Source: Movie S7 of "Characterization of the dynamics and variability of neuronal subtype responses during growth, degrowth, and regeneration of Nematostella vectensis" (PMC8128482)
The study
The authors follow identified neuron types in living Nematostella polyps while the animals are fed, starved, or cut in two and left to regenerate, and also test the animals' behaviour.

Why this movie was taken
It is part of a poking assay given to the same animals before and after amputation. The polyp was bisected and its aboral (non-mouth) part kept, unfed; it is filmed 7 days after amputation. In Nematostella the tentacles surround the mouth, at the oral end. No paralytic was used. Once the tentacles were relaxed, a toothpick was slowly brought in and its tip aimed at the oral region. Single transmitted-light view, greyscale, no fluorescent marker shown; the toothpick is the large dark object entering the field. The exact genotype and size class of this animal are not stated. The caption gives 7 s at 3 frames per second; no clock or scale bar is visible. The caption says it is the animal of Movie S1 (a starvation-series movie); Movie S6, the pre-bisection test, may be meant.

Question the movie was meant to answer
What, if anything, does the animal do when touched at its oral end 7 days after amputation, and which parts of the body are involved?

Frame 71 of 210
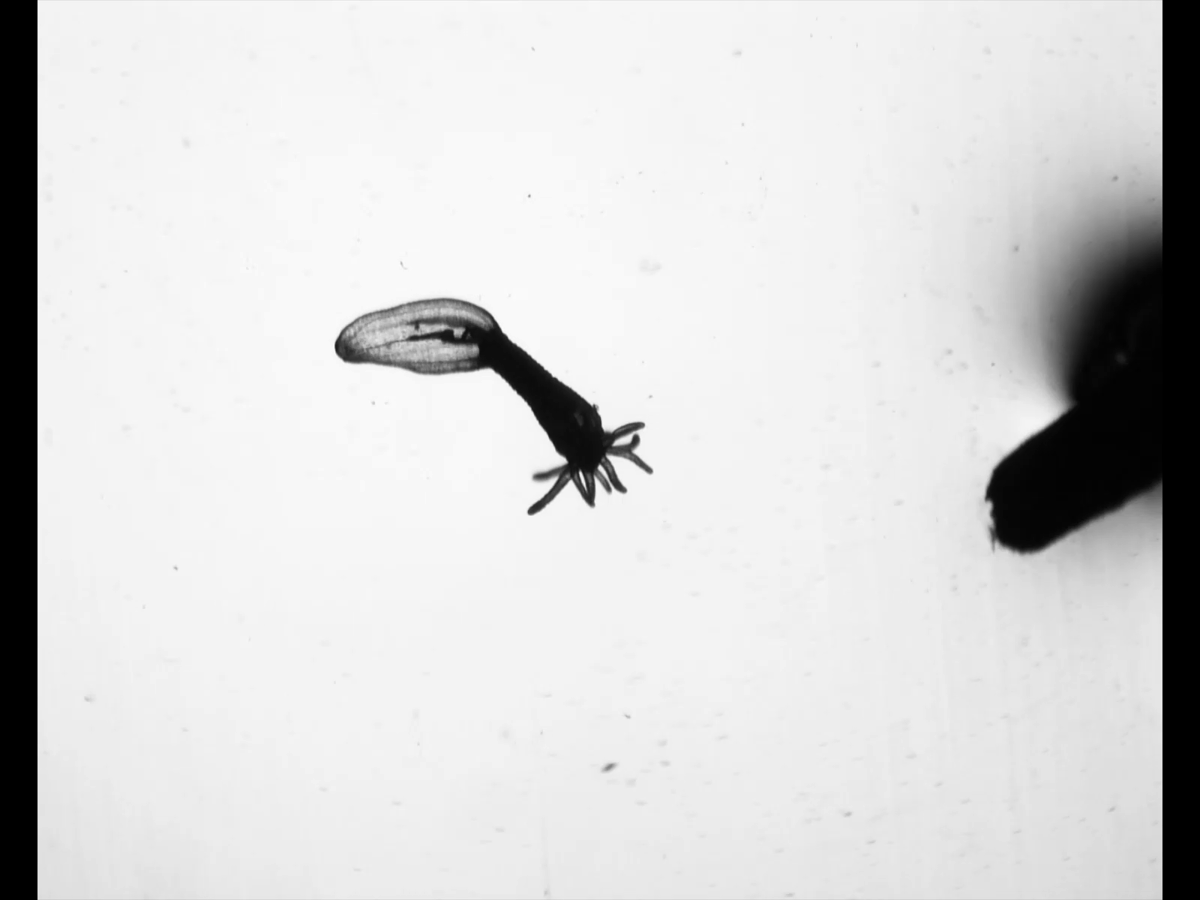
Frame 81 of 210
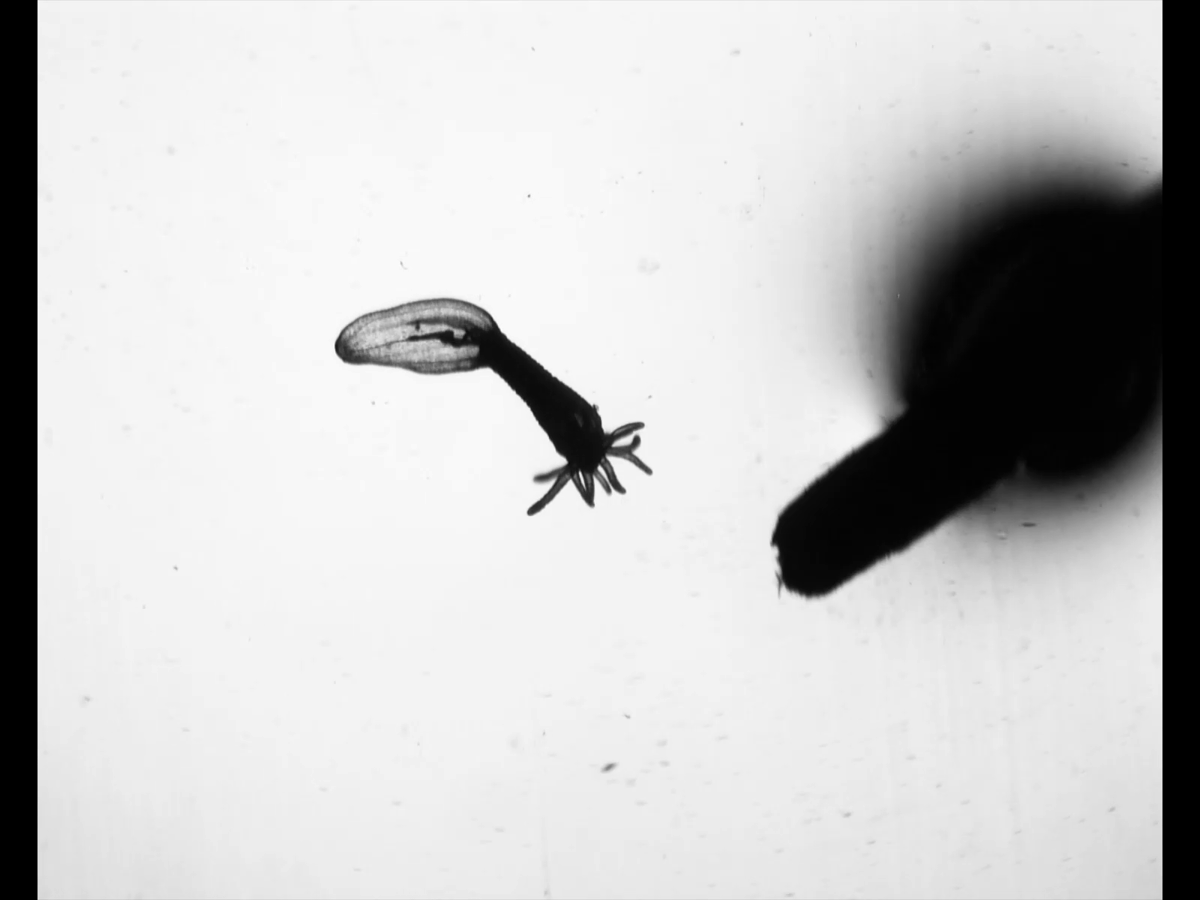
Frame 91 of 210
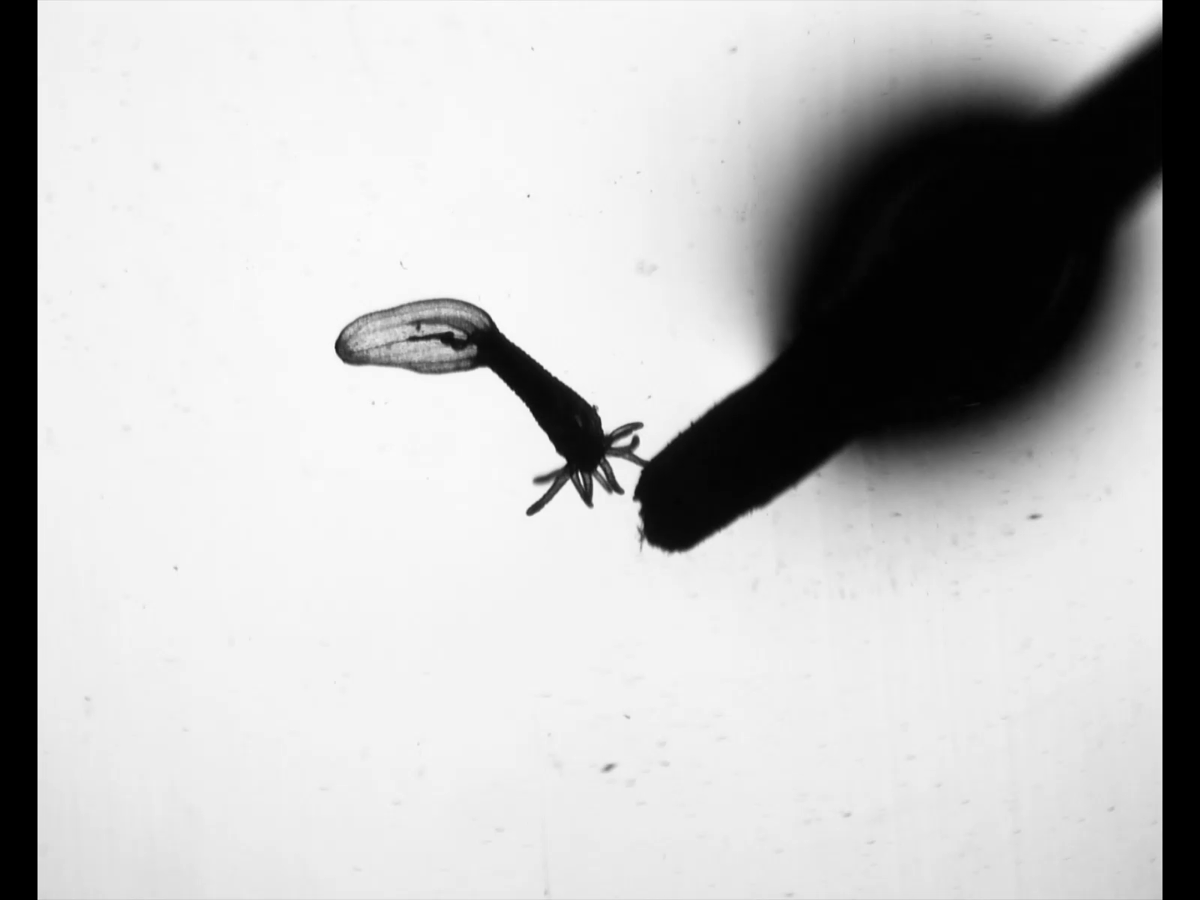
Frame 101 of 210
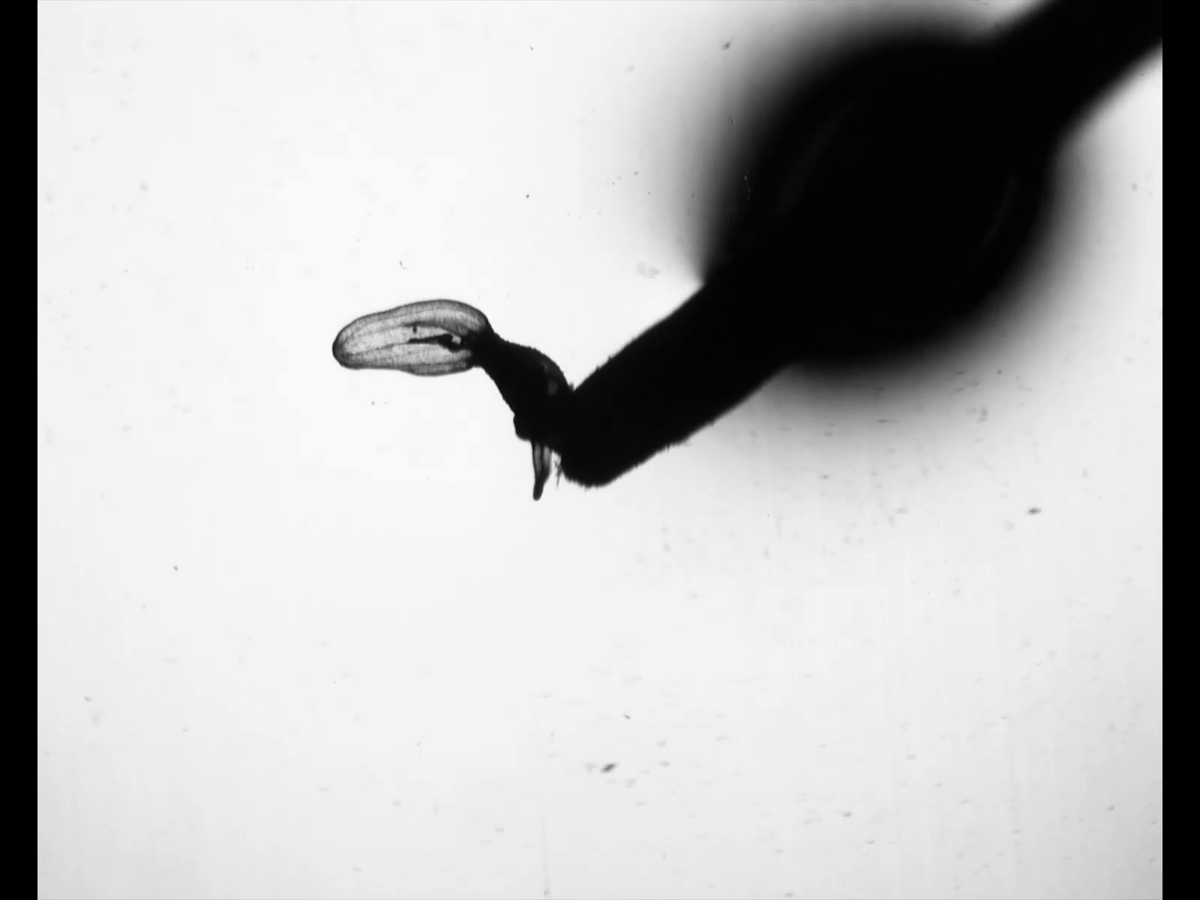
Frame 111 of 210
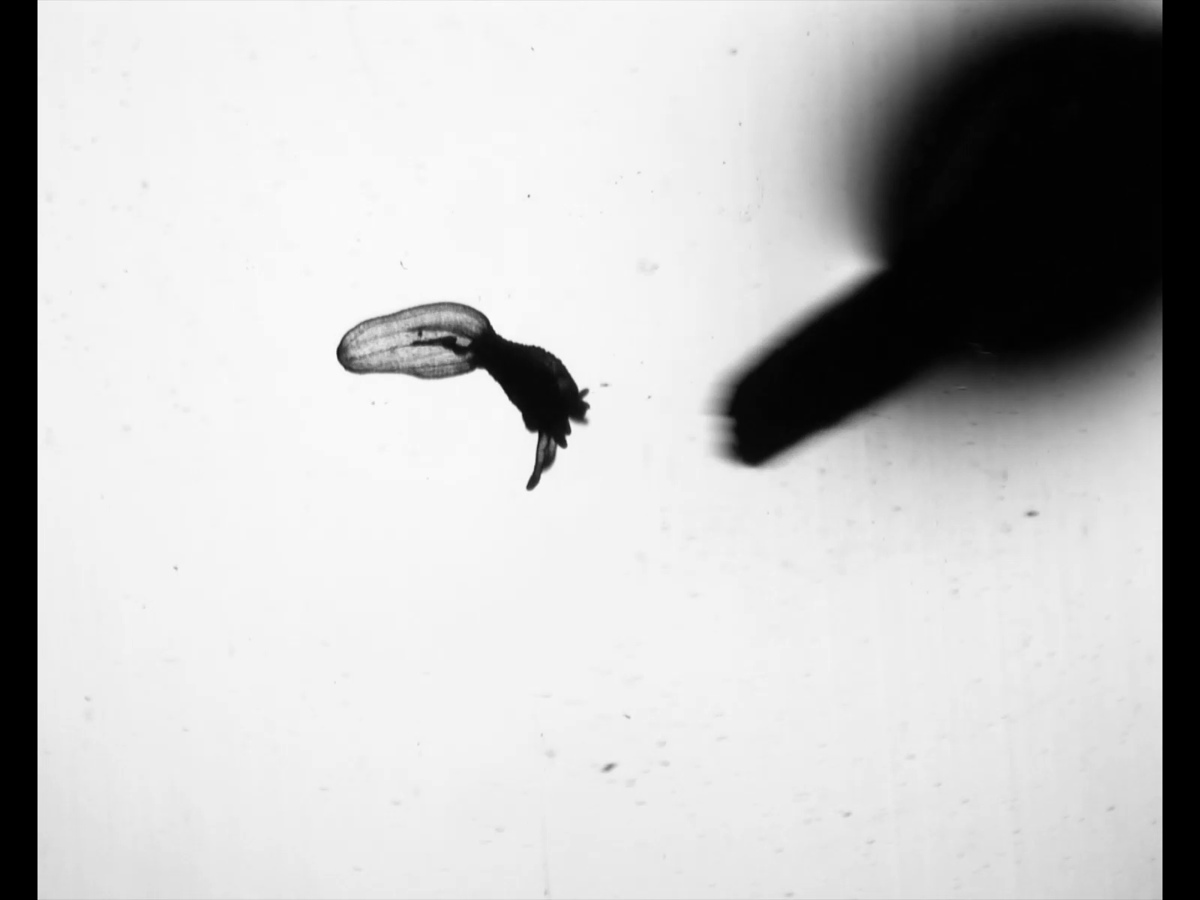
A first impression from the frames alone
The constriction may act as a hydraulic seal that confines the touch response to the oral part. Seen: between first apparent contact and release, the oral column shortens, thickens and bends and most tentacles become stubs, while the aboral chamber keeps nearly the same length, width and rounded tip. Known: the gut cavity is one continuous fluid space, so fast shortening at one end of an open tube should raise pressure and swell or move the other end. Inference: either the constriction isolates two fluid compartments mechanically, or the oral part contains so little fluid that thickening alone absorbs the shortening, or fluid leaves by the mouth. The nervous signal might also simply fail to pass the junction. The phase of the peristaltic wave at the moment of touch could then set how far a withdrawal spreads, which the background does not consider.

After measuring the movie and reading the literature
Polyp's waist need not seal its gut
When one regenerated sea anemone was poked near the mouth, mainly its front part shortened and fattened while the rear chamber swelled only slightly, and the outline measurements do not show that the narrow waist sealed the gut, because rear chambers behind similar waists swelled in the three other poke movies.

No test in this movie can show or exclude a seal directly: there is no dye, no view of the mouth, no calcium signal, and no poke without a waist. What can be measured is outline shape, for one poke of one regenerate.

The observation largely holds. Between two consecutive images the oral column shortens, bends and thickens and most tentacles become stubs. The 210 frames are only 21 images, so this is one step. Tip-to-mouth length falls from about 340 to 280 px while the chamber's greatest width stays at 77 px. The chamber is not quite inert: its registered summed width rises from 6449-6474 to about 6560 and returns, and its last 100 px gain 4-6%, although its whole volume shows no net rise (523, 532, 519k px3).

The seal is not supported. A flat chamber implies a seal only if much fluid should have been driven into it. Treated as stacked circles, the oral part holds 314-369k before and 332-348k after: a column that shortens and fattens displaces little. Even 30-40k would widen the chamber by only 2-3 px. Against my reading, total volume may have dropped up to 6% (901k at frame 85, 866k at 95, 851k at 115), so loss by the mouth remains open.

From frame 115 to 205 the waist moves aborally, aboral volume falls 519 to 294k and oral volume rises 332 to 591k, while pale lumen opens in the oral column. Much of this is tissue reassigned as the waist moves, but a fixed 120 px also loses volume (330 to 267k). Fluid passing back through a moving peristaltic ring is the simplest reading; it is inferred, and does not prove the ring was open at the touch.

In 3 of 3 other poke movies a waist is present and the bulb beyond it swells at the poke: S6 490 to 568k, S1 370 to 419k, S2 359 to 467k in the last 100 px (views). So the measure can detect swelling, and a waist does not reliably prevent it. Cautions: these are about two animals, the toothpick pushes them, in S1 the last 60 px shrink, and the S6 bulb stays swollen.

The paper shows this poke in Fig. 6i-l, reports tentacle and oral-region retraction and scores oral-only retraction as a response; it does not analyse fluid. Peristaltic pinching, ring and retractor muscles and hydrostatic mechanics are known in Nematostella. I conclude an ordinary local withdrawal during peristalsis; a leaky, phase-dependent resistance is possible and untested.

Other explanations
1. Hydraulic seal at the touch (the finding). About 12%. For: chamber near constant in 1 of 1. Against: slight tip swelling, neck not tightening, later aboral loss with oral gain, and bulbs behind waists swelling in 3 of 3 other poke movies. Not excluded; a partial seal is less excluded.
2. Fluid leaves by the mouth. About 15%, may add to the main explanation. For: total 901k or 866k before, 851k after. Against: the loss is within the scatter of the oral measurement. Mouth not visible.
3. Nervous signal blocked at the junction. About 5%. No obvious aboral contraction; a local reflex needs no block. Untested.
4. Push by the toothpick. Contributes: chamber shifts several px, tool still pressing in image 11; but shortening persists after release. About 8% as the main cause of the chamber's small change.
5. Wave phase sets the spread. Untestable: 4 of 4 poke movies have a waist, none lacks one.

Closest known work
Nearest: PMC8128482 (source, passages and Figs 3, 6 opened): the same response, local oral retraction, and the same waists as peristaltic waves; left over is only the outline volumetry.
PMC6825365 (opened, passages): Nematostella peristaltic initiation is a local pinching that moves aborally; no match for fluid or body-cavity terms.
PMC4088927 (opened, passages): column ring muscle and mesentery retractor/parietal muscles, the anatomy needed.
PMC13089338 (opened, passages): Nematostella as a hydrostatic system with a pressure-sensitive valve at the aboral pole; not a mid-body seal.
PMC8324302 (opened, passages): Hydra touch response through oral and aboral neural networks, least sensitive aborally; different animal and question.
PMC10396340 (listing only): Hydra body contractions and external fluid transport. No paper on a peristaltic ring gating a touch response was found, in nine open-access title/abstract searches only.

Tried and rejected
Neck-bounded bulb volumes in S6, S1, S2 were unreliable (neck finder ran to its limit or tentacles merged; in S6 it gave a false fall, 585 to 528k at the poke; in S1 a rise, 584 to 876k); replaced by fixed aboral depth, which is itself sensitive to tip shape. S1 after frame 145 and S2 frame 95 (blurred) excluded. S7 frame 105 oral volume excluded. Registration residual grows after frame 125, so a check is used near contact only. S5 total volume wanders 20-27 million px3 by segmentation, so it is qualitative only: the bulb beyond the moving ring shrinks and later refills. S3 and S4 (feeding) not opened.

